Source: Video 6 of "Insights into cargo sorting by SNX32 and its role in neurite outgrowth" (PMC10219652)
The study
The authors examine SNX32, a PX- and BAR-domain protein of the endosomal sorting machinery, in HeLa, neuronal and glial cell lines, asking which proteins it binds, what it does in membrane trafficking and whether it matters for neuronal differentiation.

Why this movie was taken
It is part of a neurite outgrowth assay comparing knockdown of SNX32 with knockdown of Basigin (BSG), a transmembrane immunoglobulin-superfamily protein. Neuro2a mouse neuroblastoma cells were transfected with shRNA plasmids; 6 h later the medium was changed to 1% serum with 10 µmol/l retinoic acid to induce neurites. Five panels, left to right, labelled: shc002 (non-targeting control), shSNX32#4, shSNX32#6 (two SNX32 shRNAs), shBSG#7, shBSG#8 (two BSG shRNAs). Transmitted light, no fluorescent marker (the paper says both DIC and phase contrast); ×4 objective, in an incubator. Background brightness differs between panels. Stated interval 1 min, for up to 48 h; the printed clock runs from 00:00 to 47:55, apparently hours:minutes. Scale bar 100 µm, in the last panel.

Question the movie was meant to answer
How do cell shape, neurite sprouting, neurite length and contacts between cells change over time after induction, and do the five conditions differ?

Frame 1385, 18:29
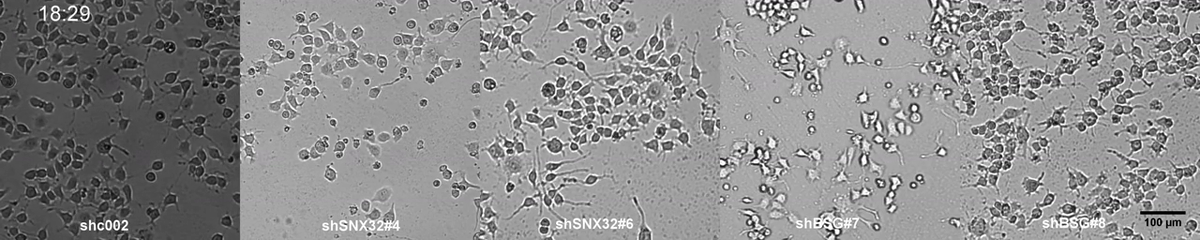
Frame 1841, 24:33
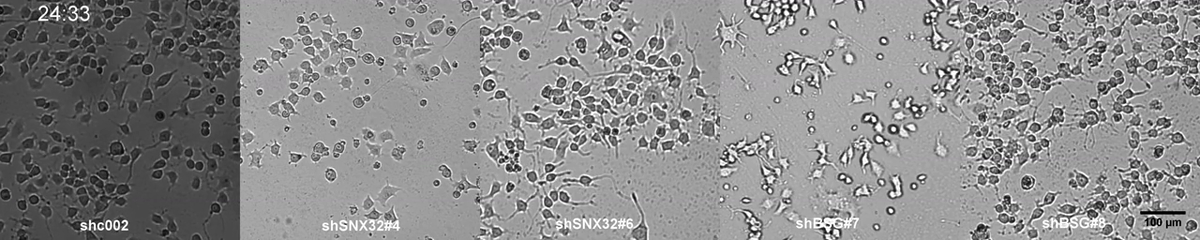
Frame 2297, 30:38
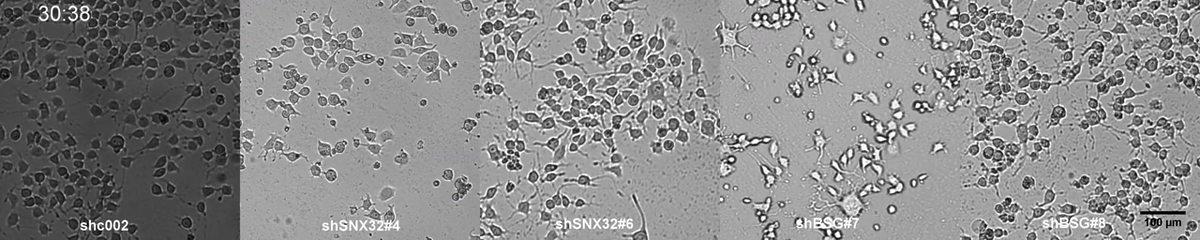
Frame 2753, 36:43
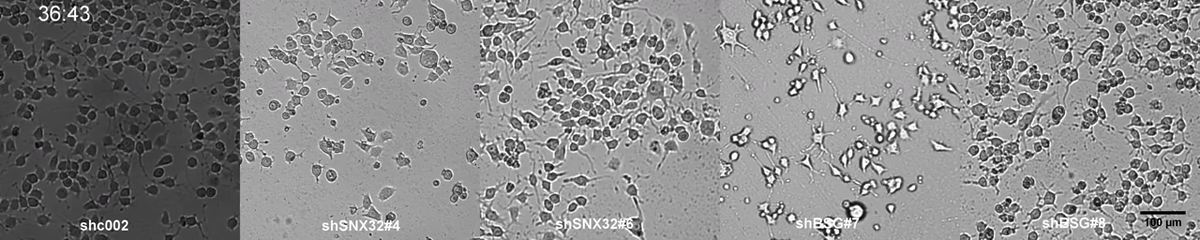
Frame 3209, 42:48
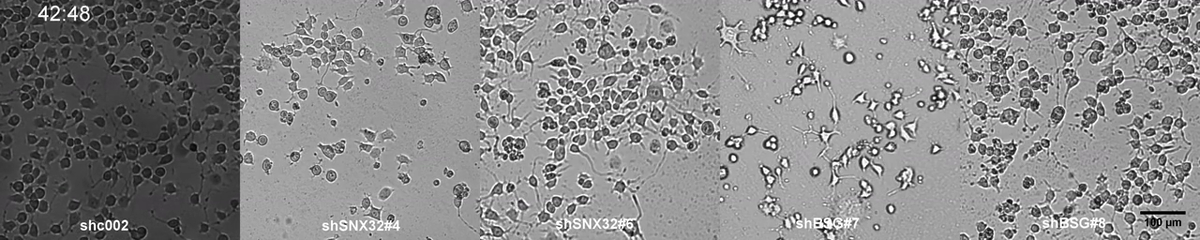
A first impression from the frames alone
A neurite that seems to lengthen because the soma moves away from an anchored tip. From 24:33 one soma keeps a process running into the cluster. At 26:00 the process is roughly 90 µm long. The soma moves away from the cluster, and at 32:48 a process of roughly 130 µm still ends at cells near the cluster edge. The far end appears held while the soma moves, so length may be added under tension rather than by an advancing tip. Towed growth is known in other neurons after the tip has attached. It would matter for this assay because neurite length would then depend partly on soma motility, the property that differs most between the panels.

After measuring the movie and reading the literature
Nerve-like process lengthens as its cell walks away
In one control cell, a thin process whose far end stayed nearly still roughly doubled in length over about three and a half hours, mainly because the cell body moved away; the longer process seen nearly five hours later ends on a different, moving cell and cannot be shown to be the same one held at the same spot.

A process can lengthen because its tip moves forward or because its cell body moves back. The first reader proposed the second for one control Neuro2a cell, from 24:33 to 32:48. The continuous, fixed-anchor version over that whole span is not established. The first half is.

From about 23:10 to 28:10 the soma leaves the crowded cluster while the far end stays near the cluster edge. Between 24:33 and about 28:05 the traced process grew from 70 to 136 µm. The soma moved 56 µm (43 to 68) and the far end 9 µm (-4 to 21), so soma motion gives 87% (72 to 107) of the gain. The shaft stayed nearly straight and swung with the soma, which suggests, but does not show, tension.

At about 28:15 two neighbours reach the line and the long process is lost from view. The lower strand then ends on one neighbour, B, and the soma's process reaches only B. The strand fades at about 31:40-32:15. At 32:48 the 134 µm process ends on B, which has moved. From 30:56 soma motion gives only 42% (25 to 57) of the gain.

How general is it? Of four chosen processes measured, three lengthened by soma motion: the target, an shBSG#7 cell measured against a fixed landmark, and a thread between two shBSG#7 cells. One, in shSNX32#6, grew 96 µm by its tip with a still soma and later retracted, so the method separates the modes. Of four long control processes followed by eye, only the target lengthened this way. In Video 5 one pair of siSNX32 sisters drew out a thread that broke; Video 7 showed none at 90-min sampling. So it occurs, but is not shown to be common.

Mechanism is untested. One shBSG#7 shaft kept its bends as its soma left, as if laid on the dish. Another thread parted and drew back about 17 µm, which fits tension or retraction. Neither is the target.

The paper does not report this in the text, Figs 7 and 8, their supplements, or the source data searched. It scores cells with elongated neurites; that a departing soma adds to such counts is inference. No knockdown effect can be claimed: there is one field per condition, and my automated motility figures are confounded by debris.

The nearest result opened is retrograde axon extension in zebrafish olfactory neurons (PMC5561127); stretch as a growth stimulus is older (PMC4547500). What remains is one measured example in a common cell line, and a caution for neurite assays.

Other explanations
(1) Tip advance. Against for 24:33-28:05: far end +9 µm (-4 to 21) of about 65. For after 30:56: the far end supplies more than half of the gain. 10% for the first phase.

(2) A different process, or one passed to another cell, by 32:48. For: long process lost from view at 2125-2161, lower strand ending on B from about 2185 and fading at 2377-2425. Against: same soma; B may sit on an unbroken neurite. 70% for the later phase.

(3) Trailing process laid on the dish without pulling. For: L1's stationary bends. Against for the target: its shaft moves sideways and straightens. 35% for the target's first phase.

(4) Leftover bridge between sister cells. For: Video 5 siSNX32 cells divide at frame 727, and their thread lengthens to about 799 and breaks. The L2 pair could be the same; its division was not traced. Against for the target: process already runs into the cluster at 1699, but its origin was not traced. 10%.

(5) Stage drift. Against: neighbours and debris do not share the motion. Under 3%.

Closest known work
Nearest, opened: PMC5561127. Zebrafish olfactory neurons form axons by 'retrograde extension', somata moving away from tips attached to the brain. Same geometry. There, soma motion is mainly passive, in an embryo, and does not need the axon. What is left as new: one measured example in a Neuro2a retinoic-acid dish.

PMC4547500, opened: cites Weiss 1941, Bray 1979 and 1984 and others for stretch as a stimulus of axon growth; same principle, applied force.

PMC11524947, opened in part: model linking cytokinesis, cell crawling and axonal outgrowth, with motion and adhesion of the cell body as the main difference. It fits the mixed modes and the sister-cell thread.

Not opened, search entries only: PMC4584967 and PMC4532915 (force in axon growth); PMC6400498 (collective dendrite extension in C. elegans).

My searches (titles and abstracts only) gave no paper dividing Neuro2a neurite lengthening into soma and tip motion.

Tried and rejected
Results against the reading: later-phase soma share only 42%; 1 of 4 control processes followed showed it; Video 7 showed none; the shSNX32#6 neurite grew by its tip and then retracted, from 153 µm at 1261 to 66 µm at 1501; L1's shaft kept its bends; a second control cell near the lower right has a far end that retreats before re-extending.

Automated soma tracking: median 2 h displacement 12.2 µm in shc002 and 3.2 µm in each other panel. Not used as a comparison: fixed debris is probably counted, contrast differs, links over 5 px are dropped, one field per condition.

Needed tests not possible: cutting the process, force, membrane or microtubule labels. A full regression of length on soma and tip motion in five panels was not done; crowding and 2-pixel-wide processes prevent reliable unbiased tracing. The ridge readout for L1 was noisy left of x=905 and only the kink at x=910 and points to 915 are used.

